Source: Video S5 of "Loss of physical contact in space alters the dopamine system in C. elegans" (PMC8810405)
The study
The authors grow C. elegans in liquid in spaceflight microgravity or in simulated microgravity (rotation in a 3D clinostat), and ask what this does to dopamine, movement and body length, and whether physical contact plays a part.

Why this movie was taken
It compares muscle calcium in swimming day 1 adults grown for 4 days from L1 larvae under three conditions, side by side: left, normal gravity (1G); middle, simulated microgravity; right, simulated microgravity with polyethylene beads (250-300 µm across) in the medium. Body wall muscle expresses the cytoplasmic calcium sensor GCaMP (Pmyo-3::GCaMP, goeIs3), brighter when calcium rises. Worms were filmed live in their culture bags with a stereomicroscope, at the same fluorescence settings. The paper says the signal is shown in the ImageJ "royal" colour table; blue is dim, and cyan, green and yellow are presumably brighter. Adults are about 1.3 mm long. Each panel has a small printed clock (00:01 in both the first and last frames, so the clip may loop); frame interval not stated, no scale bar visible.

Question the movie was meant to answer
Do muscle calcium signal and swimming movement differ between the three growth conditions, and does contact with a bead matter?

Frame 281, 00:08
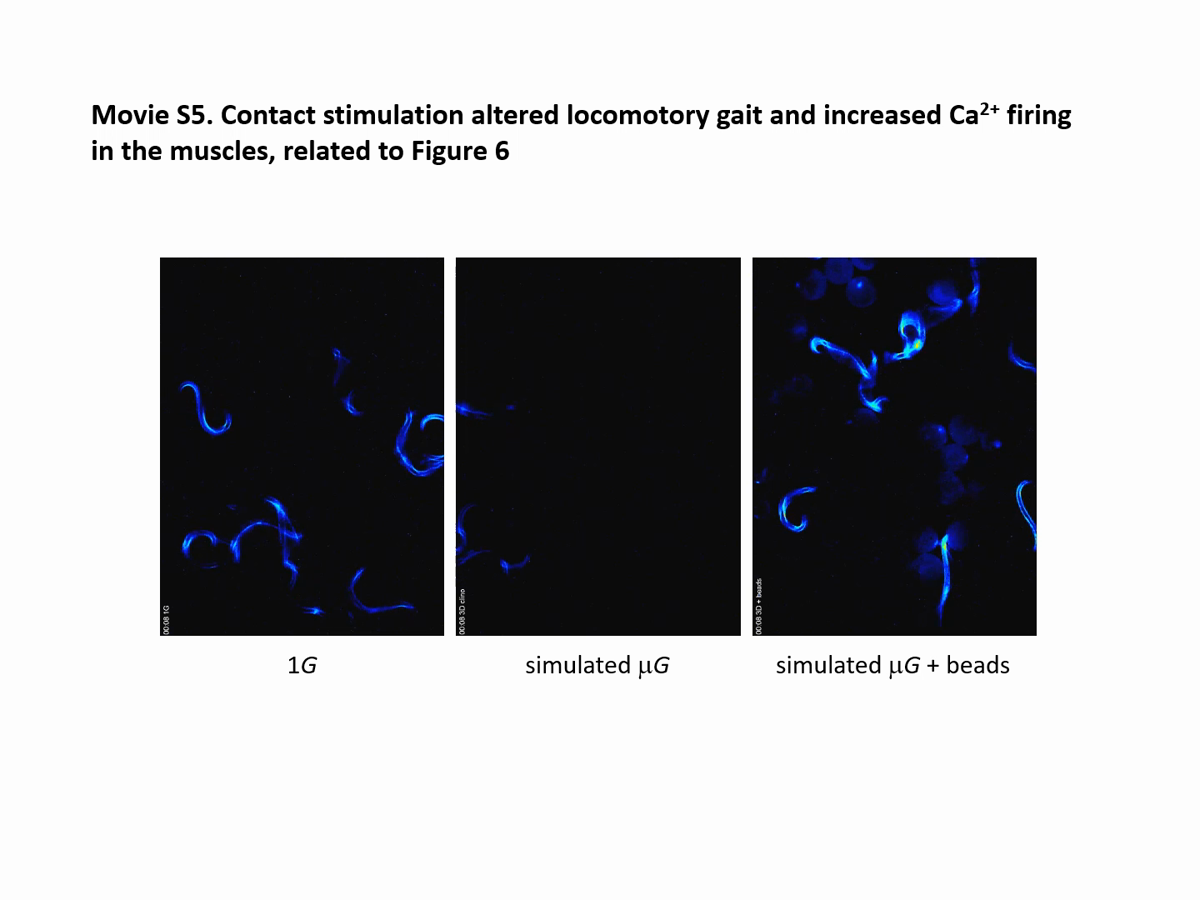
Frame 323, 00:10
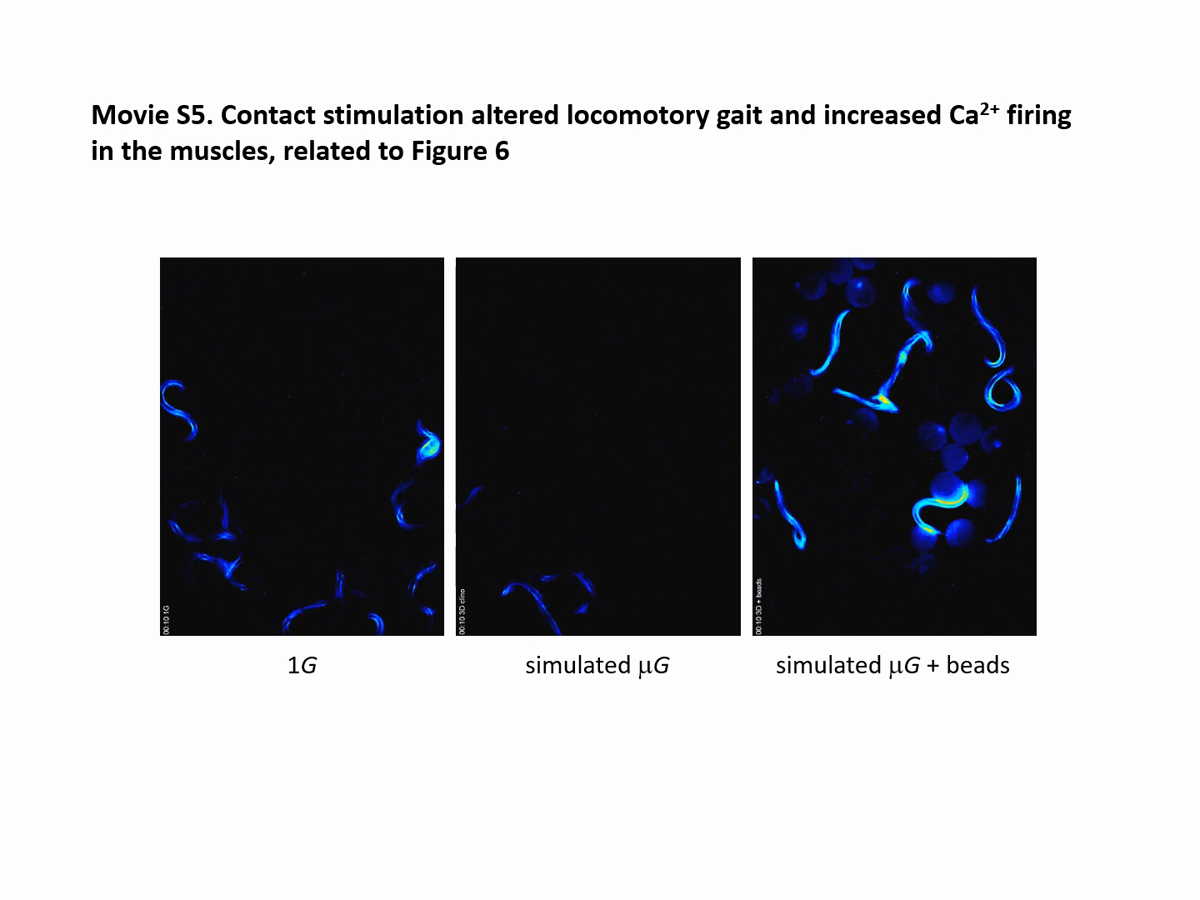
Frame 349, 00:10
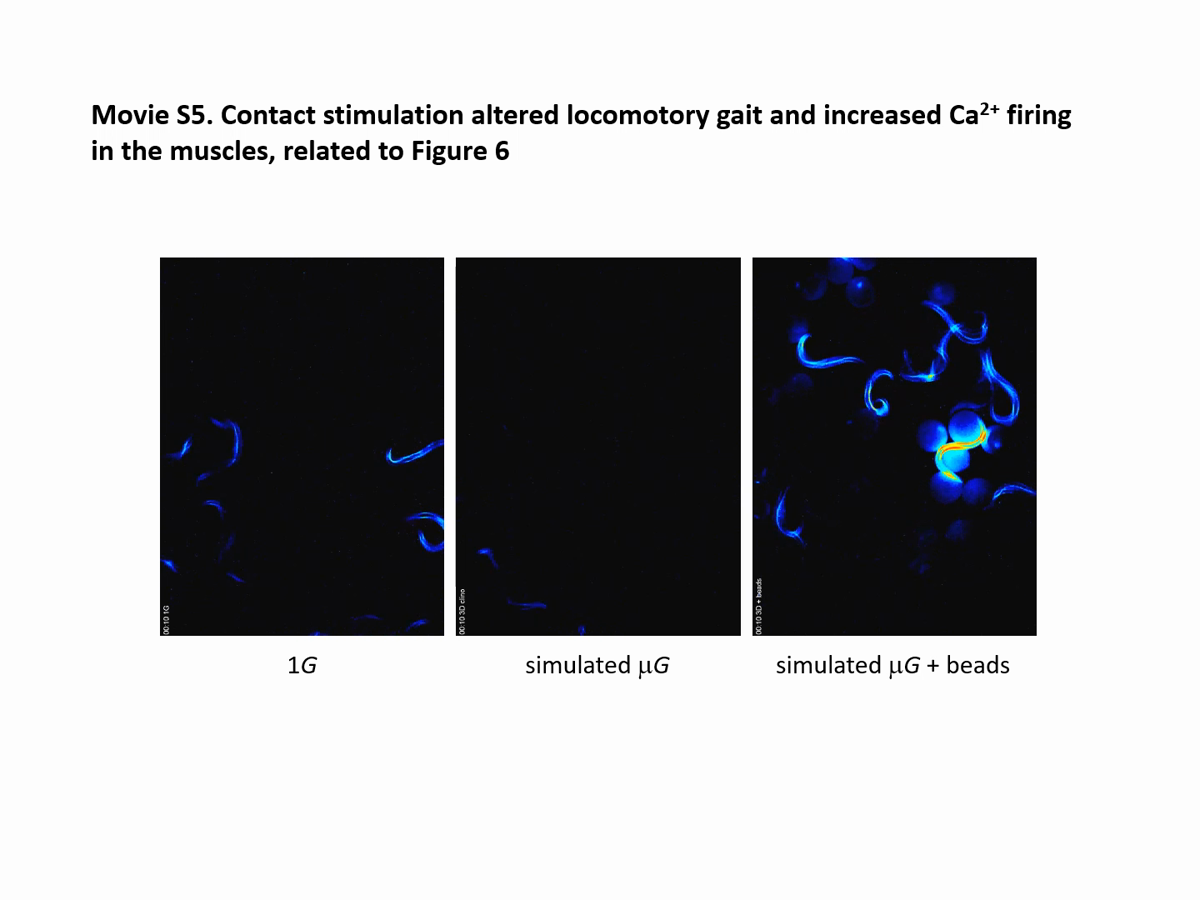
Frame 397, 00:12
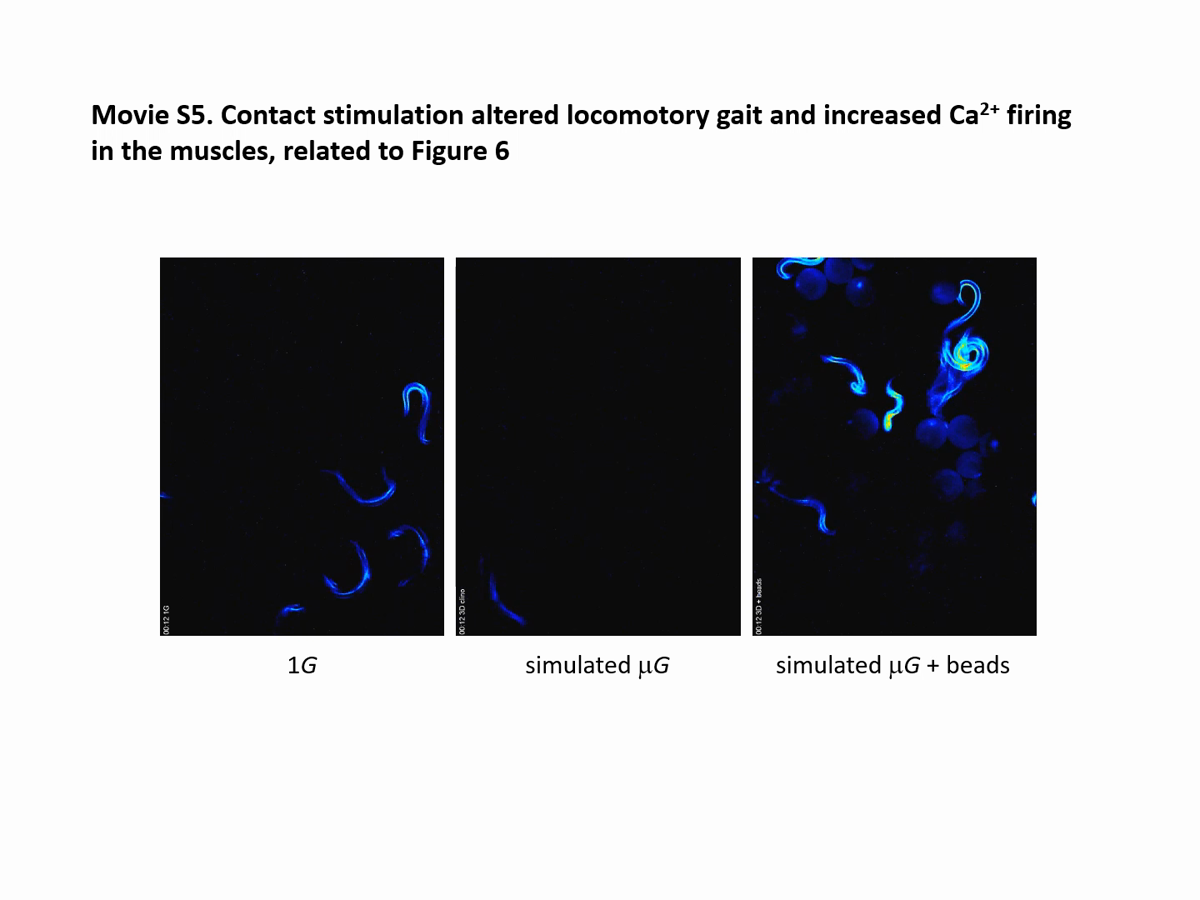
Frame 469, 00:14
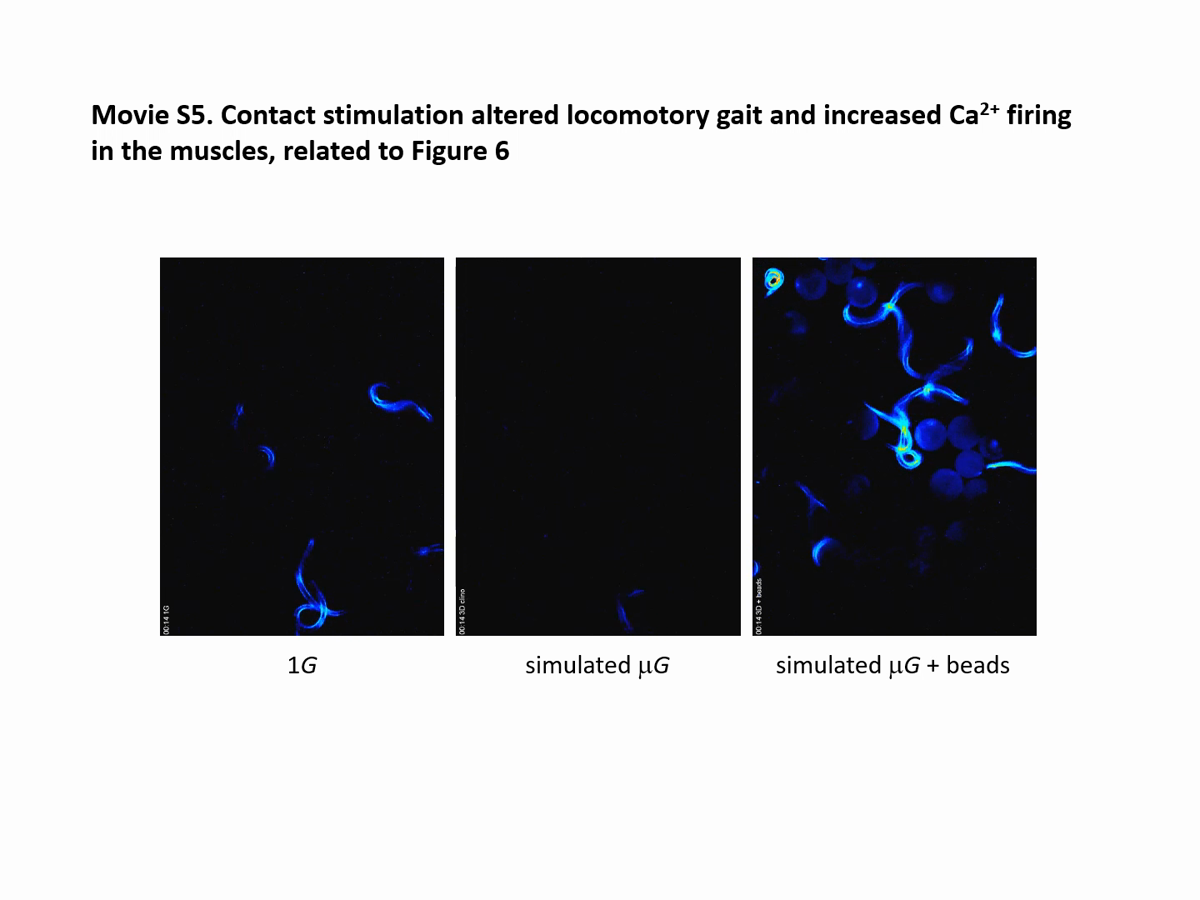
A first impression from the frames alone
Muscle signal follows the gaps between beads and disappears faster than the sensor should fade. Frames: an open S-shaped worm reaches the highest extended-body signal in the movie. Both muscle strips glow even in nearly straight stretches, and bead faces toward the worm brighten with it. As it leaves, each stretch dims as it clears a bead, including a marked drop within one image (about 0.13 s by the clock). Established: GCaMP3-type sensors take roughly 0.5-1.1 s to lose half their signal (PMC4630588, PMC4277086). Inference: beads probably scatter or focus excitation and emission, so part of the apparent contact-evoked calcium rise is optical. This bears directly on the study's readout.

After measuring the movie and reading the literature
Worm muscle glow brightest where beads touch
In two measured encounters in one film, worm muscle looked brightest where plastic beads flanked it and the beads lit up too, so bead optics may inflate the reported touch-evoked calcium rise, but this is untested and part of the rise looks real.

The optical cause proposed by the first reader is untested: it needs muscle GFP worms or a neutral red marker among the same beads, and neither exists in these data. The one internal check that could separate causes came out partly against it.

Worms with a green calcium sensor in body wall muscle swim among beads about a quarter of a millimetre wide, and the paper reports more muscle calcium on bead contact. The first reader saw one worm glow where beads flanked it and dim as it left.

The spatial pattern is there. In the one worm traced, over 13 frames, signal was about 38, 64 and 82 units with no, one or two beads alongside, unrelated to body bend, and rising towards beads in 11 of 13 frames. A stretch in open water read 16.5 while the tail tip on a bead read 63. Worm-facing bead sides lit up. A second encounter in the same cluster repeated the brightening, dimming and brightening: 2 of 2 measured encounters.

The fast fading is weaker evidence than claimed. GCaMP3 in worm muscle takes 1.09 s to lose half its signal. The second worm kept 0.58 after 0.26 s, or 0.78 with a compressed colour table. Both beat the in-worm value, but free worms dim as fast, and steep segment drops were rarer in the bead worm than in free worms. The exact sensor, GCaMP3.35, has kinetics I could not find.

Against a purely optical cause, the second worm's body outside the cluster also brightened about 1.45-fold, then returned. For some optical part, flank-light subtraction removes most of the gain, though it may remove too much, and the gap stayed bright while the outside part faded at 709-717 (few pixels). I therefore favour a mixture: a general rise during pushing, probably calcium with some focus change, plus a bead-linked optical addition.

Figure 6A prints a similar scene, glowing beads included, and 6B plots 'contact' intensity. Methods use the strongest single-channel intensity, and I found no muscle-GFP or ratio control. The nearest paper opened, PMC4277086, used both controls in swimming worms, without beads. What remains new is the bead-flanked brightness itself. A follow-up imaged contact calcium on plates; I did not see its result.

This is a caution for one panel, drawn from two encounters in one cluster. It does not touch the dopamine, gene expression or movement results.

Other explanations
1. Real local contact-evoked calcium (authors' reading) as near-total explanation: about 0.25. For: contact coincides with brightness; outside body also brightens; GCaMP3 rise half-time 35 ms in vitro allows the onset; mid-body stays bright. Against: bead glow shares the place; 16.5 in open water beside 63 on a bead. Not excluded.
2. Whole-body co-contraction: contributes, about 0.55. For: a check, more equal strips. Against: does not explain local differences within one worm.
3. Focus or depth: about 0.2 as main cause. For: free worms flicker as fast; no depth information in the film. Against: sharp, double-striped worms beside the cluster stay blue-cyan.
4. Bead autofluorescence or fixed bright illumination: <0.05. Unvisited beads are dim and return to dim.
5. Compression, repeated frames, colour scaling: cannot create it; repeats are regular holds and the ordering survives the compressed scale. Ratios do depend on scale.
6. Overlap of body layers: fits bright coils without beads, not this extended worm.

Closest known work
Nearest: PMC4277086 (opened, passages). Same: GCaMP3 in body wall muscle of swimming worms, and concern for brightness changes that are not calcium; uses tagRFP-T ratio and muscle-GFP control worms. Differs: no beads. Left as new: bead-flanked stretches of one worm reading brighter in a single-channel recording, with the beads glowing.
PMC4630588 (opened, passages): GCaMP3 kinetics only.
PMC13270498 (opened, passages): follow-up with the same strain and 250-300 um polyethylene beads for culture; calcium during contact imaged on plates. It may give bead-free evidence for contact calcium; its result and movie were not seen.
PMC3637061 (abstract only): silica nanoparticles raise fluorescence collection by scattering; very different size and system.
PMC8810405: source paper, opened.
No paper found on bead-dependent brightness of a calcium sensor in worms; searches matched titles and abstracts only.

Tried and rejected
Against the optical reading or weakening it: (a) outside part of the second worm brightens too; (b) bead worm has fewer steep segment drops than free worms; (c) free worms dim as fast as the second encounter; (d) compressed colour table brings the fall above the in-vitro sensor floor; (e) 2 of 13 frames show no bead-distance relation and the mid-body stays bright. Dropped: segment dimming as proof; 'entirely optical'; the exit values of the first encounter after 375 (window loss). Curvature as driver rejected (rho -0.02). Automatic bead mask only supportive. Movie S4 unusable. S1-S3 not opened; captions describe no bead imaging.

